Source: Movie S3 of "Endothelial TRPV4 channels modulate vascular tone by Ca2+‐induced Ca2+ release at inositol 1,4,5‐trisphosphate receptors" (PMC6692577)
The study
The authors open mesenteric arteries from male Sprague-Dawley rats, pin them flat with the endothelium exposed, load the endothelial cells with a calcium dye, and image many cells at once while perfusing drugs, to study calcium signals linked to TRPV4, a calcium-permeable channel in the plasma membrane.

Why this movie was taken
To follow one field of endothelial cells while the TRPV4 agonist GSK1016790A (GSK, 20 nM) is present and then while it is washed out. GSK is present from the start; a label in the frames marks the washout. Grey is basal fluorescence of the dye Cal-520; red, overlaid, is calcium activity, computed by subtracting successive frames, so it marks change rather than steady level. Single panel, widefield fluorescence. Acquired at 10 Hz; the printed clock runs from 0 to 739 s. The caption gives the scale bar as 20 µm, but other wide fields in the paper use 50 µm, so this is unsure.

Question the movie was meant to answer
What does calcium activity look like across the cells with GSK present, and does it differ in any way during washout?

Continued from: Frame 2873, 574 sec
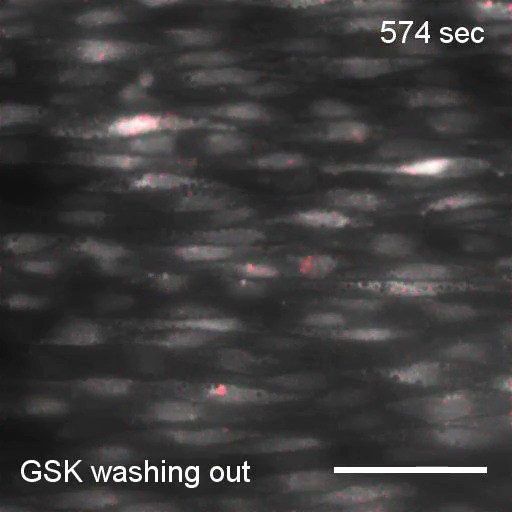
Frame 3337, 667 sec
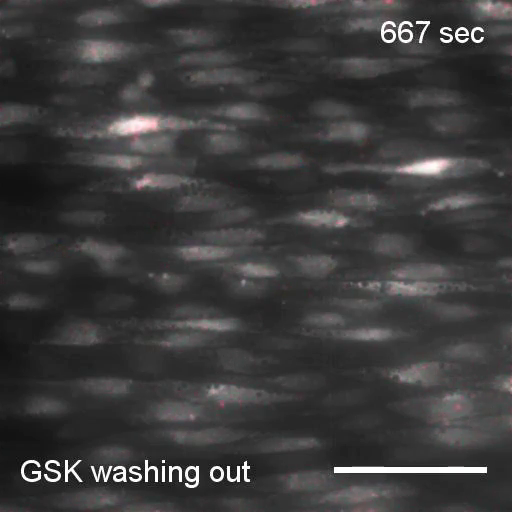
About 515 to 610 s into washout, the endothelium sinks back to near-silence, so the response at 572 s was an isolated event rather than a recovery. The patches of 574 s are gone by 589 s, and no whole-cell response follows in this interval. Dye loss cannot be judged here, because the basal image under the activity is a single fixed picture.

A few local sites still open, each for a second or two. Part of an upper cell changes at 604 s, a patch of thin cytoplasm lights at 623 s, another spot appears at 639 s, and a cell at the field's edge changes at 660 s. Two places repeat: thin cytoplasm between mid-sheet cells at 613 and 620 s, with a faint streak nearby at 604 s, and the cytoplasm just below an upper cell at 642 and 663 s. Such recurrence suggests persistent sites of IP3-receptor release or calcium entry, too weak without GSK-driven TRPV4 entry to recruit their cells. Much of the fine speckle over brighter cells is probably noise, and rundown remains possible.

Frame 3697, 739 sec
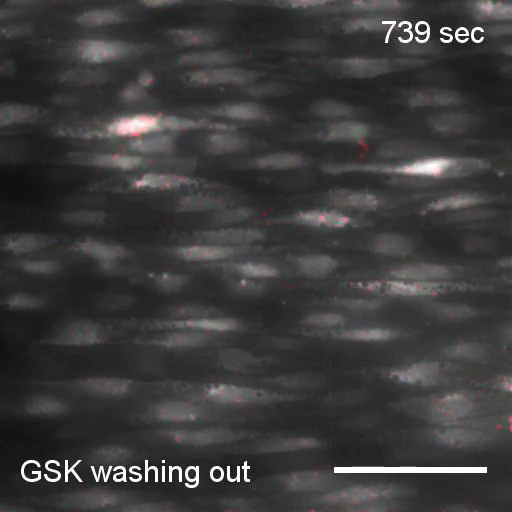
About 610 to 680 s into washout, the endothelium remains nearly silent, with no whole-cell calcium event. Local sites persist and reopen in the same places. The cytoplasm just below an upper cell changes at 674, 708, 732 and 739 s, roughly every 10 to 30 s, and the thin cytoplasm near the tapering end of a mid-sheet cell changes clearly at 681 s and more faintly from 697 to 739 s. Each opening is gone within a second or two and covers only part of a cell, as expected of a cluster of IP3 receptors or entry channels that stays below the level needed to recruit the rest.

One of the two brightest cells has a weak bout at 689 to 694 s that the other does not share, probably a small calcium rise, although local movement cannot be excluded.

Overall, frequent, spreading events under GSK outlast washout onset, then become steadily rarer and mostly local. Fading TRPV4 entry fits best. In the companion Movie S1 a sheet was almost silent before GSK, which supports a drug effect, but activity there also declined while GSK was still present. Without a time control or second GSK exposure here, rundown or desensitisation remains possible.

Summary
The endothelium is a sheet of interacting cells whose calcium can rise through entry, including via TRPV4, and through IP3-receptor store release. With GSK present (0 to 60 s), cells signalled out of step, in bursts of calcium change lasting seconds. Some fired repeatedly, and active zones moved along cells and appeared next in neighbours (11 to 18 s, 30 to 40 s, 46 to 53 s). Clear fronts moved at about 3 to 6 µm/s, taking the scale bar as 50 µm, which cell size favours. This probably reflects TRPV4 entry bringing IP3 receptors to threshold. Gap junctions need not carry the spread: in mesenteric artery endothelium IP3-evoked waves pass between cells without them (PMC12243451).

Washout, labelled from 60 s, did not stop signalling at once. The area changing per frame averaged about half its GSK level from 60 to 100 s, a quarter from 100 to 160 s, an eighth from 200 to 300 s and a twentieth or less after 300 s. Whole-cell events continued far longer than a sparse sampling suggests, including 123, 145, 172, 221, 247 to 250, 284, 320, 373, 527 and 572 s. After that only small local sites opened. Releasable stores therefore persisted late into washout while large events became rare.

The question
With GSK present, calcium activity is frequent, asynchronous and often spreading; during washout it declines gradually over several minutes to sparse, mostly local sites. Compare 0 to 53 s with 140 to 180 s, 240 to 285 s and 589 to 739 s. Compact events covering more than about 40 µm² fell from some 55 per minute under GSK to 23 at 130 to 190 s, about 4 at 300 to 460 s and under 1 after 600 s. The movie answers only partly whether GSK removal is the cause. In the companion Movie S1 another sheet was almost silent for 50 s before GSK, which supports a drug effect, but its activity then fell about fourfold between roughly 200 and 280 s with GSK still present. Without a time control or second exposure here, desensitisation or rundown remains possible. Steady calcium levels and dye loss are both invisible, because the basal image is fixed and the activity layer marks only change.

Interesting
Events became rarer more than weaker. One lower cell fired at about 100, 122, 140, 178, 219, 244, 320 and 373 s, with intervals stretching from about 20 s to over 50 s, yet its last event was its largest. Across the sheet, typical event area roughly halved while intensity hardly changed until very late. TRPV4 entry may set how soon threshold is reached, while stores set event size. Fairly sure of the pattern, less of the mechanism. Measure ΔF/F and intervals per cell through washout, then block IP3 receptors or deplete stores.

Some sites reopened in the same place: just below an upper cell (642, 663, 674, 708, 732 and 739 s), and in a mid-sheet cell (404 and 436 s) that later responded as a whole (572 s). They may be clusters of IP3 receptors or TRPV4 channels that start larger events. Moderate confidence in the recurrence, low in its identity. Apply TRPV4 or IP3-receptor blockers and stain for both proteins.

One of the two brightest cells carried an ordered wave at 277 to 285 s and weaker bouts later, independent of the other. It may be a cell with unusually high resting calcium or dye. Moderate confidence; a ratiometric indicator would separate these.

Spread between neighbours was common to about 127 s, but later large events (250, 284, 373, 527 s) recruited none clearly. Neighbours may need TRPV4 priming to respond. Low confidence, from few events. Trigger single cells by IP3 uncaging, with and without GSK.

